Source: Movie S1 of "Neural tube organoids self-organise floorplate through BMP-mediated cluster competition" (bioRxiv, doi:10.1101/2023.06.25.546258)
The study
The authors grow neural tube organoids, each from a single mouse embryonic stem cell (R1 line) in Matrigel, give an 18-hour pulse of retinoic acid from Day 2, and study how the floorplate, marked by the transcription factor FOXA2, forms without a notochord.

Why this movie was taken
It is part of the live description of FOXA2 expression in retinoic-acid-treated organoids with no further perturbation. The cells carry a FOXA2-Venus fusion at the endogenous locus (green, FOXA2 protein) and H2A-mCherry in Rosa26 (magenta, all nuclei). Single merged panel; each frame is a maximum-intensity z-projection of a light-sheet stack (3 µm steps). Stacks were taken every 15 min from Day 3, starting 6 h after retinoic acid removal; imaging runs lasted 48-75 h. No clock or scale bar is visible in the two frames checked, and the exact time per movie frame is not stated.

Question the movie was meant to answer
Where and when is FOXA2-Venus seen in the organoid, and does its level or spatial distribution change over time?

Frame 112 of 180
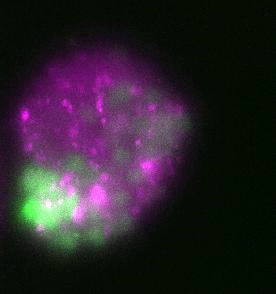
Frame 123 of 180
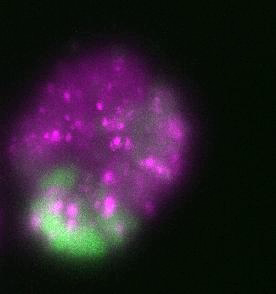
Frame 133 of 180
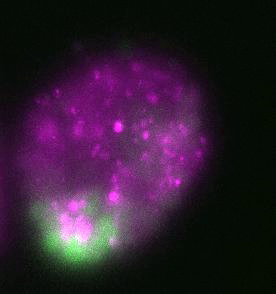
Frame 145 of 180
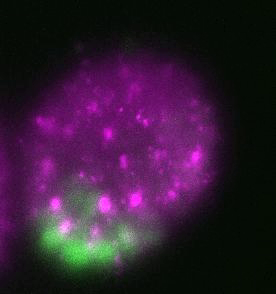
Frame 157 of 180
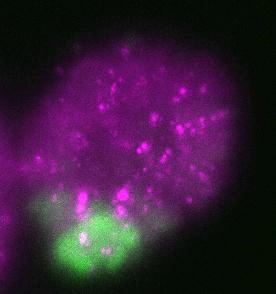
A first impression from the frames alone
A second FOXA2 group first draws weak cells in, then loses FOXA2 in place while the dominant group keeps its own. Seen: the far-flank group gathers weak expressers up to about frame 106, then fades progressively to a trace, while H2A there persists and the dominant domain's summed Venus is maintained. Established: FOXA2 can sustain itself and floorplate cells can make Sonic hedgehog, so a committed group would be expected to persist. Inference: self-activation is either not engaged in the smaller group or is overridden, perhaps by an inhibitory signal from the larger group or by a minimum group size. Merger and global bleaching explain it poorly.

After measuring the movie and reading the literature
Losing floorplate patch goes dark without joining winner
In this one neural tube organoid a second, weaker patch of future floorplate cells loses most of its FOXA2 protein over about 14 hours while the main patch keeps it, which is the "cluster extinction" that the source paper itself reports, counts and tests.

The first reader saw a second FOXA2 group gather weak cells and then go dark while the main group stayed on. What the files cannot settle comes first: nuclei are not resolved in these projections and nothing is perturbed, so neither the fate of single cells nor the cause is tested here.

The darkening itself is real, for the one flank group in this organoid. Over 13.5 hours (frames 103 to 157) its net Venus falls from 69.9 to 13.0 while H2A in the same area does not fall. Fixed sectors, drawn without reference to green, agree: the flank loses 70% of its Venus, the dominant side 7%, and flank H2A stays level. That makes bleaching a poor explanation. Growth could dilute the protein about two-fold, too little for the fall seen.

"In place" needs care. The two groups stay more than one organoid radius apart and the dominant side gains no Venus, so they do not merge. Yet the angle between them narrows from 151 to 102 degrees, and fading is strongest on the side farther from the dominant group. Tissue turning or uneven fading would both do this. The earlier gathering is seen only in projection.

The other organoids behave as the authors label them. In the extinction example two of three clusters fade and one persists; in the sorting example groups join and Venus climbs. These are chosen examples, not a frequency.

The source paper already reports this. It defines cluster extinction, scores it alone in 45% of organoids that went from two clusters to one and with sorting in 20%, and shows that a cluster is likelier to vanish when another is present. It links this to BMP from FOXA2 cells with NOGGIN as protector. Fig. 2C shows this very flank group fading, though it is not plotted. The reader's inhibitory-signal guess is therefore the paper's published claim. The minimum-size guess remains open: in the extinction example the largest-area cluster lost, but the winner had more near-ceiling pixels. The SHH premise is also open: clustering proceeds without SHH, but more Shh-null organoids lack FOXA2 later.

Against competition here, 14 of 52 lone clusters vanish unaided and double losses are also in excess. I put FOXA2 loss in the flank tissue at 0.85 and competition as its main cause in this group at 0.65. The finding is sound but already in print.

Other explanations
Likelihood is as the main cause here.

1. Autonomous decay after the retinoic acid pulse, no competition. Not excluded by any movie; 14 of 52 lone clusters vanish. Against it as a general rule: the paper's two-cluster statistics. 0.2.

2. Cells join the dominant domain. For: angular separation falls from 151 to 102 degrees and residual signal lies nearer the dominant side. Against: distance stays above one organoid radius, and the flank loses 309k while the dominant side does not gain (1157k to 1074k). Some transfer from cells between the groups is possible. 0.06.

3. Sinking in depth or light attenuation. Against: mean H2A in the flank sectors stays 94-105. Caveat: a projection can show H2A from other layers, and the authors' x,z check is stated for the Fig. 2D movies, not S1. 0.05.

4. Death or replacement by FOXA2-negative neighbours. No burst of fragments stands out; needs 3D tracks. 0.03.

5. Bleaching. Against: flank sum falls 70% and the dominant side 7% between frames 103 and 157. Bright Venus debris in S4 stays 212 to 207 for 121 frames but is near display ceiling, so it is weak evidence. 0.01.

6. Dilution by growth is a contributor, not a full rival: organoid area about 26,300 to 44,300 px (frames 103-163), about 2.2-fold in volume if volume follows area^1.5, against a roughly 6-fold fall in net Venus.

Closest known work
Nearest: the source preprint 10.1101/2023.06.25.546258 (opened). Same organoid, phenomenon and proposed mechanism. What is left is only a plot of this movie's flank group, which adds a number and no new biology. Its journal version was searched for and not found in the open set.

PMC8159931, human neural tube organoids (passages opened): FOXA2 scattered, then patterned; no live loss of a competing cluster in the passages read.

PMC7563139, review of spot competition in cell-polarity models (passages opened): larger spots grow at the expense of smaller ones until one remains. Same logic, but protein clusters inside single cells.

PMC5702072 and PMC4302915, gastruloid symmetry breaking (openings only): no cluster extinction in what was seen.

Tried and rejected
Rejected as main cause: bleaching, merger, duplicate frames, display mixing.
Withdrawn after rechecking: that the dominant group clearly falls (its whole side is 93% at frame 157); that the flank fades evenly at a fixed place; that S3's loser was equally bright; that SHH is irrelevant to retention.
Flank sums before about frame 95 were left out of the decay fit because the control quadrant still held FOXA2 cells. No 3D or nuclear tracking was possible.
Seven literature searches found no earlier live report of FOXA2 cluster loss.

